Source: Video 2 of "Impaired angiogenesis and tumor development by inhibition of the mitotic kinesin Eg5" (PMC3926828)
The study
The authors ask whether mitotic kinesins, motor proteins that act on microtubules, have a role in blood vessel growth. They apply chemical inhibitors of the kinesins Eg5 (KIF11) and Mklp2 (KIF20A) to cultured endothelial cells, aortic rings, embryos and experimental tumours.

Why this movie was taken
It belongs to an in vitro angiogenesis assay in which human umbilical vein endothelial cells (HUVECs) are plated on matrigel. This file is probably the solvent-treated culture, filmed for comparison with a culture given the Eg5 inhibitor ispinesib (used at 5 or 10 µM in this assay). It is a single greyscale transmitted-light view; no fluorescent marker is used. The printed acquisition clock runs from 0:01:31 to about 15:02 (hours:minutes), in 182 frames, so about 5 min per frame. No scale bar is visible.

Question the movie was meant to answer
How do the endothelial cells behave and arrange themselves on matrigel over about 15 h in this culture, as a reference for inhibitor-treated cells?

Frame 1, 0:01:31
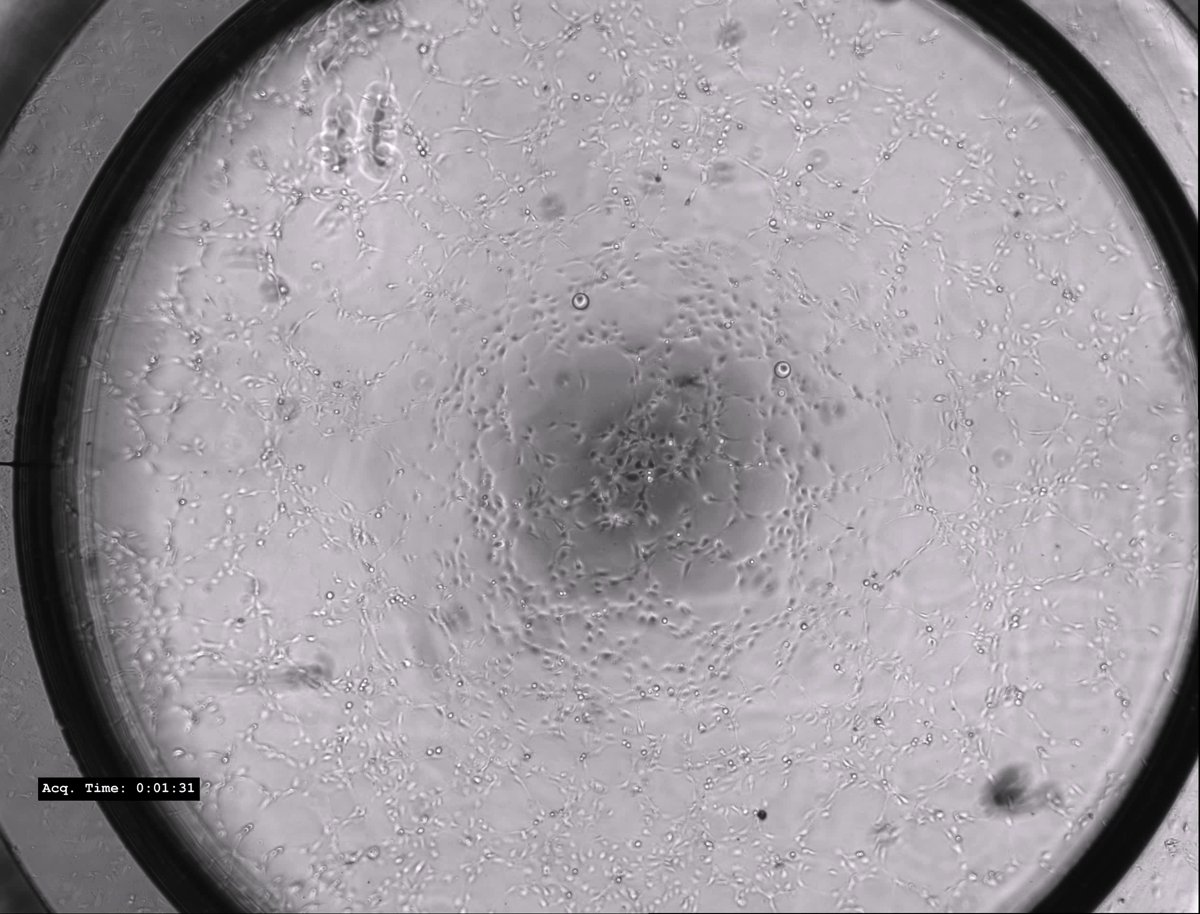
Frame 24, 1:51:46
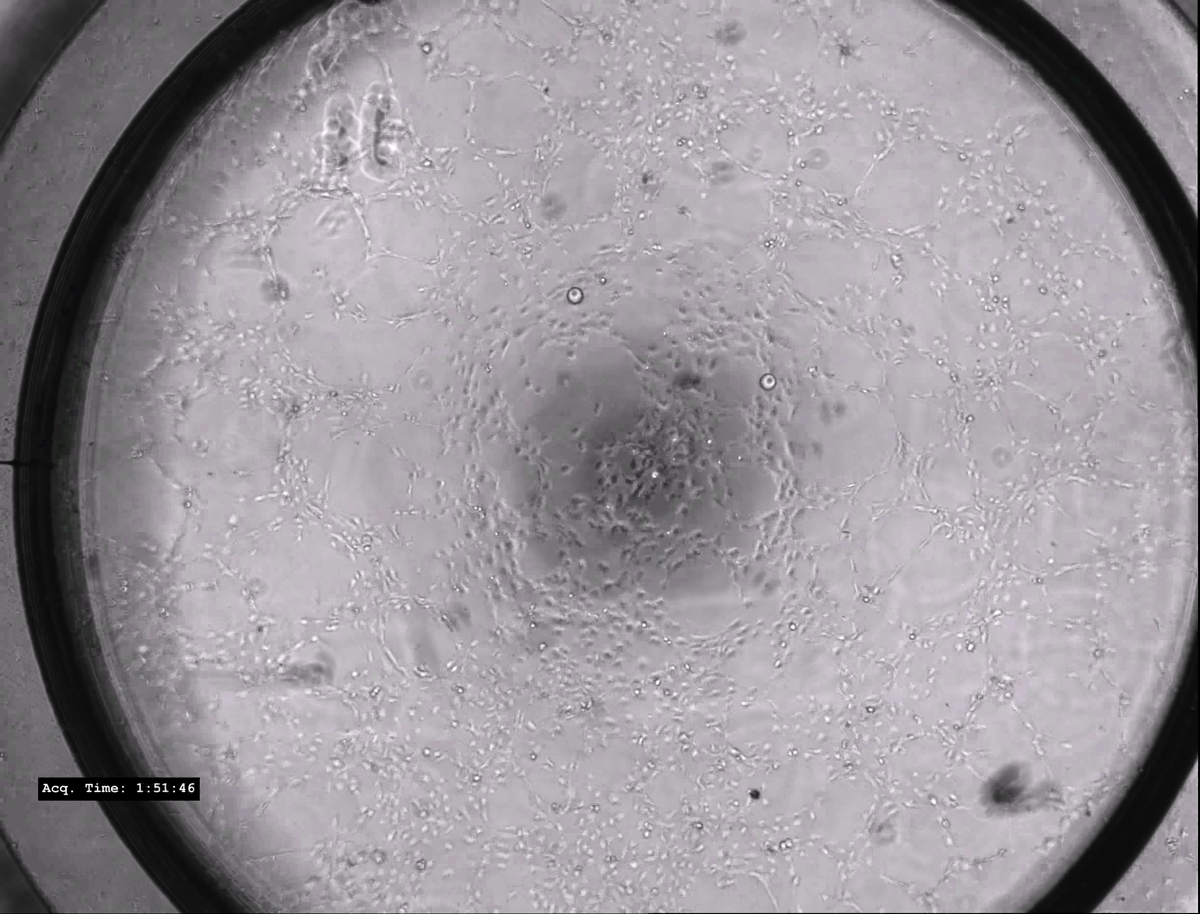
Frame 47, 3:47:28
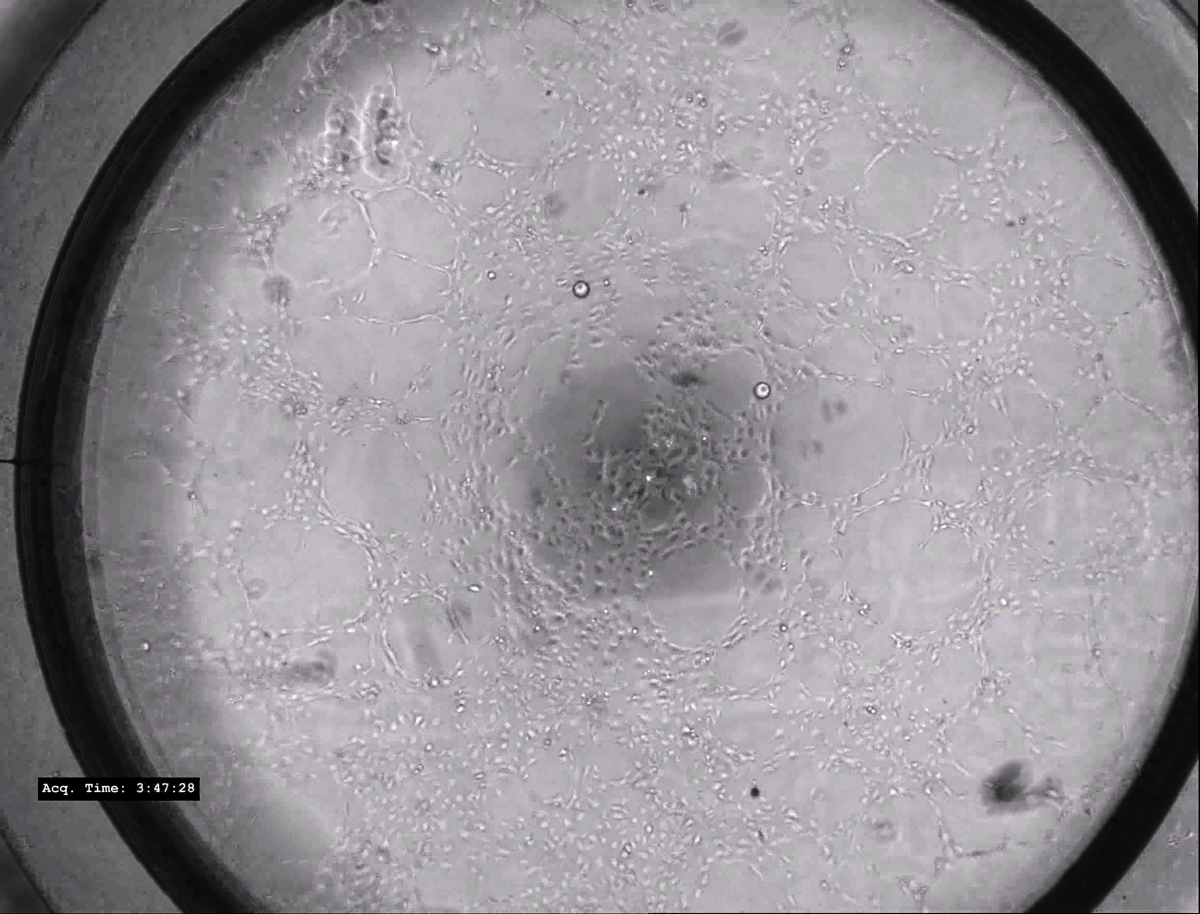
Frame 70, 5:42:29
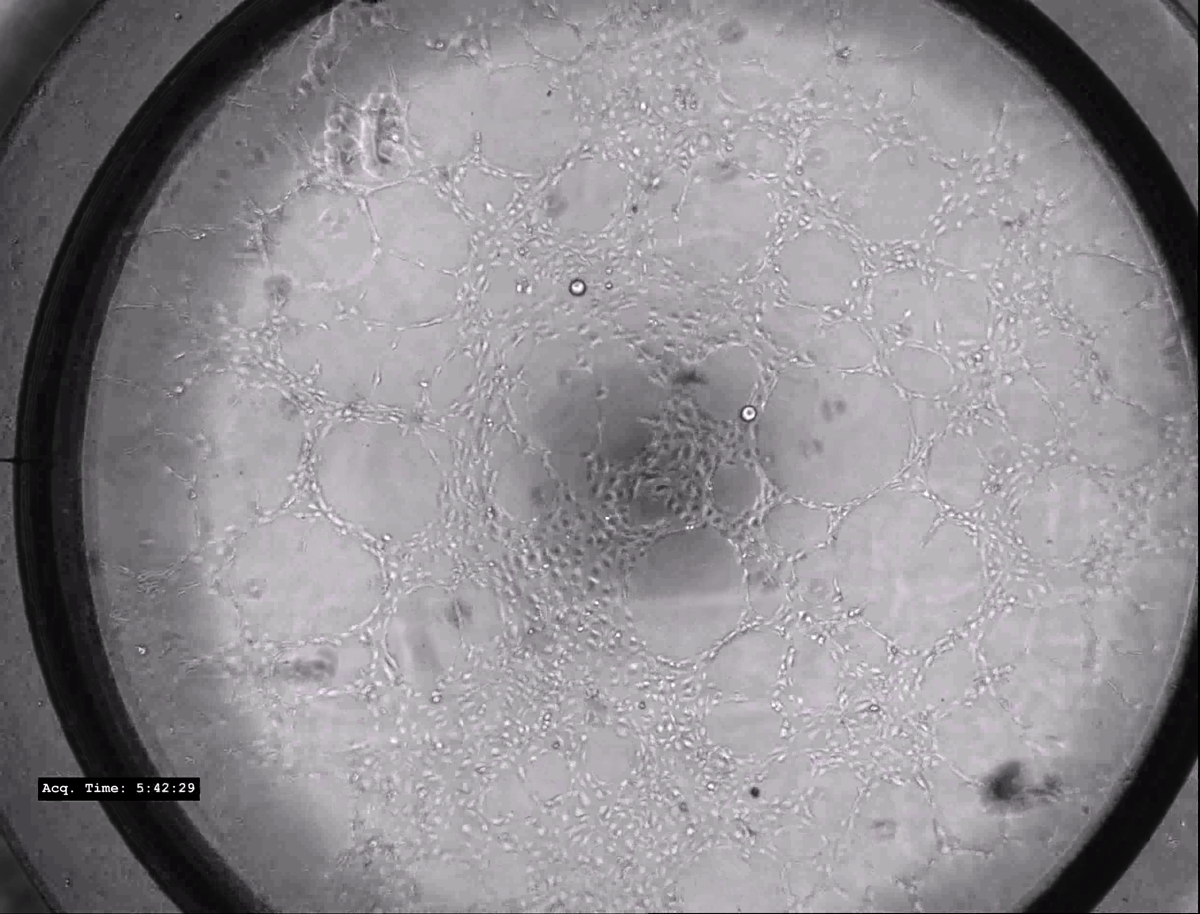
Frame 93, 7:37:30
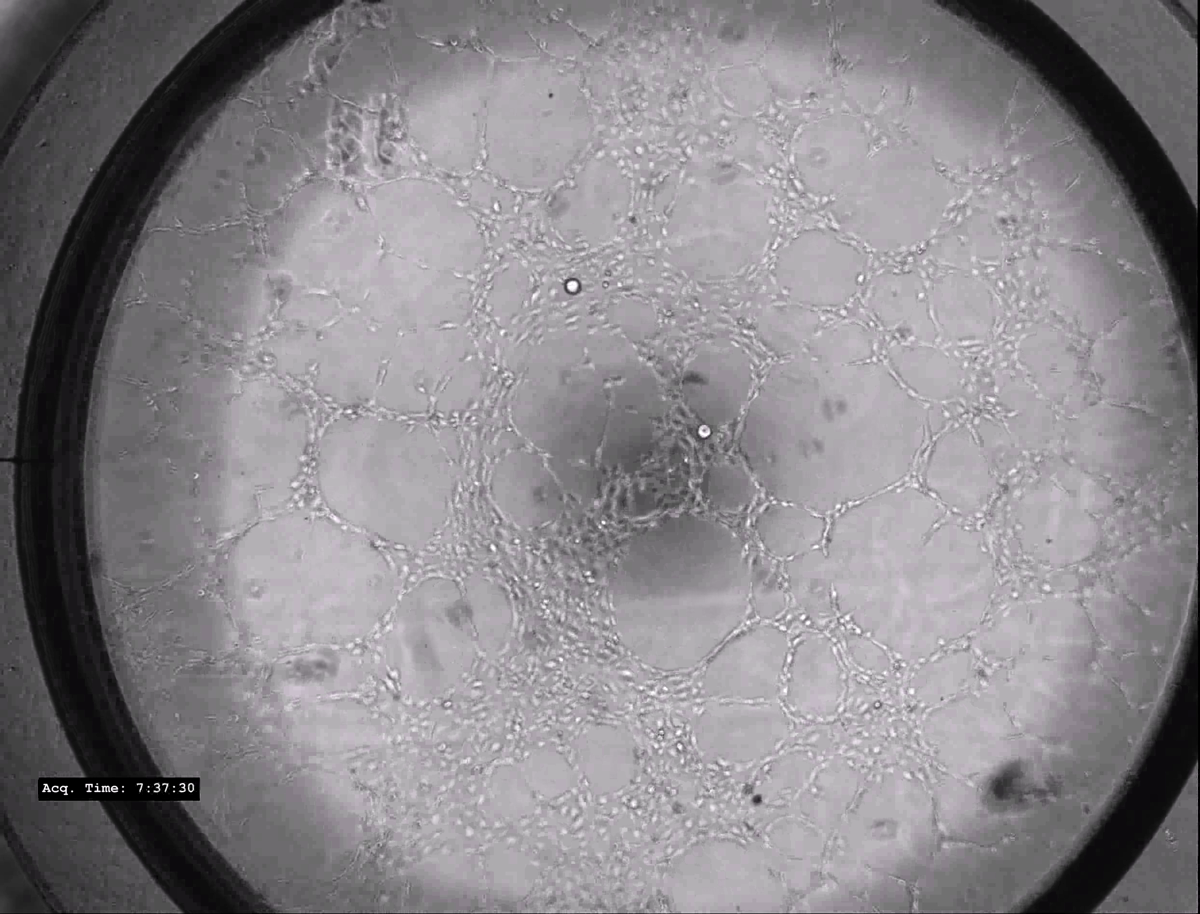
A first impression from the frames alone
A passive-looking particle travels into the central cluster while a similar one stays put. Seen: one round particle moves steadily toward the central cluster, covering a little under a third of the close-up width over 15 h, and ends in the middle of the final cord junction. A similar particle not far away, and the fixed out-of-focus dark mark beside the cluster, hardly move, so stage drift is excluded. Motion is uneven. It creeps at first, makes larger steps between frames 78 and 83 and between 88 and 93 as it leaves a cord on its flank and crosses toward the cluster, then slows. From about frame 99 the particle moves toward the rim of the large opening while that rim moves toward the particle, so material approaches the junction from both sides. Inference: the particle may be an accidental tracer of inward gel or cell-sheet transport, which would support compaction of the cluster itself and not only dragging by the widening opening. Alternatives are rolling down a dimpled gel, convection in the medium, or active handling by cells. The notes did not use it.

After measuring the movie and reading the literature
A debris particle hops across cells into cluster
In one dish of blood-vessel cells, one of two stray round particles drifts and hops into the central cell cluster, and in all eight of its largest single-frame jumps the neighbouring cells hardly move, so it does not faithfully report how the cell sheet moves.

What was claimed. A large refractile particle moves into the central cluster of a HUVEC culture on matrigel while a similar one stays put; it may act as a tracer of inward sheet or gel transport.

Limits first. This is 1 particle of 2 in 1 well. There is no cell-free or myosin-inhibited control, no gel marker and no height information, so what drives the motion is untested.

What is there. The motion is real. Tracking every frame gives net 141 px for the moving particle and 5 px for its partner, and the best fixed mark shifts no more than 3 px. The particle ends in the final cord junction. It creeps at about 1 px per 5-min frame and makes eight steps above 4 px, including the two episodes the reader saw. Late on it goes down while the opening's rim rises.

What it means. A faithful tracer should move with its neighbours. In 8 of 8 hops it does not: 91-100% of neighbouring patches stay within 2 px while the particle moves 4-13 px, and the same measurement recovers an imposed shift of hop size in 8 of 8 cases. Over the whole movie neighbour flow sums to about (-42,+6) px against the particle's (-102,+91). The stationary partner does not follow its neighbours either. The sheet compacts inward and may carry the particle slowly; patch tracks in frames 6-77 were too scattered to exclude this. The passive-tracer reading is therefore not supported. Rolling and active handling, which the reader also listed, fit better.

Driver. Hop directions toward the dark centre hinted at rolling down a dimple (4 of 8 within 7 degrees), but the count falls from 4 to 0 depending on the assumed centre. Strands touch the particle before it leaves its cord, and granular material lies where it had been, which suits release or hand-over by cells. Neither is shown. The other movie has no comparable particle.

Literature. The paper names the videos and plots endpoint network counts; Figures S8 and S9 show proliferation and adhesion; no particle appears. Matrix recruitment by HUVECs on Matrigel was shown with embedded microspheres in PMC6327038, and cell layers moving large cargo in amoebae in PMC6364505.

Verdict. A real, single, accidental event: debris partly carried at most and jumping relative to cells. Low interest. Caution: stray particles here should not be read as gel tracers. Beads in the gel and on the cells, beside a cell-free well, would settle the driver.

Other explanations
1) Passive tracer of sheet or gel compaction (reader): the sheet does flow inward near the centre (-21 px mean within 30-70 px, wide scatter); against, 8 of 8 hops are not shared by cells and B moves +3 px in x where its neighbours flow +19. About 12% as main cause. 2) Rolling down a dimpled gel: 4 of 8 hops point within 7 degrees of the assumed dark-spot centre, but this depends on the centre chosen: within 10 degrees 3-4 of 8 for centroid estimates and 0 of 8 for a centre at the visible late shadow (675,500). B starts at a similar distance (186 vs 168 px) and does not go in, though it may be stuck. About 35%. 3) Cell pulling, tether release or hand-over: strands reach A in frames 61-77, A leaves a cord, granular material appears where it was at frame 92; no contact or force marker. About 40%. 4) Convection or meniscus: dark spot and bright disc shift in both wells; B stays. About 8%. 5) Stage drift, codec or tracking artefact for the net motion: excluded by fixed mark, B and eye. About 2%.

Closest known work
PMC6327038 (opened at keyword passages): HUVECs on Matrigel with embedded microspheres; cells recruit matrix into the network pattern, permanently; crosslinking removes it; on synthetic fibres actomyosin inhibitors reduce bead motion. Same: inward recruitment of material during network formation, tested with proper tracers. Differs: our particle is large, not shown to be in the gel, and moves relative to cells. PMC6364505 (opened at keyword passages): Dictyostelium cells carry microparticles; single cells move objects up to five times their size and collectives move objects more than ten times larger. Same: cell layers can move big cargo toward a gathering centre. Differs: amoebae, and cell carriage was demonstrated there, not here. Left as new: only an incidental hopping track in one HUVEC culture.

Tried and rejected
Frame differences: frames 1-2 near-duplicate, periodic pattern fitting compression or refocus, no splice at hops. Chained template tracking is unreliable over long spans: it moved the fixed dark mark by about 14 px, so its reading for the small opening (about 30 px left, 3 px down, frames 10-111) is not used as evidence; by eye that opening moved left about 37 px and up about 8 px while A moved about 85 left and 55 down. The same weakness applies to the tracks of small objects in the other movie. Smoothed correlation of particle and ring-flow velocity was weak (x 0.31, y -0.06); an earlier flow setting gave (-42,+10). A second flow test spot meant as an empty control gave (-36,+4), but it lies near moving cords, so it is not a clean negative control. Optical flow fails for a 12.9-px shift. Hop into frame 79 is partly shared by cells (about -2 px in x). Particle size shrinks slightly in both particles (dark-ring radius about 10 to 7 and 8 to 7 px) while centres saturate: focus change likely, identity unresolved. No scale bar, so pixels only.

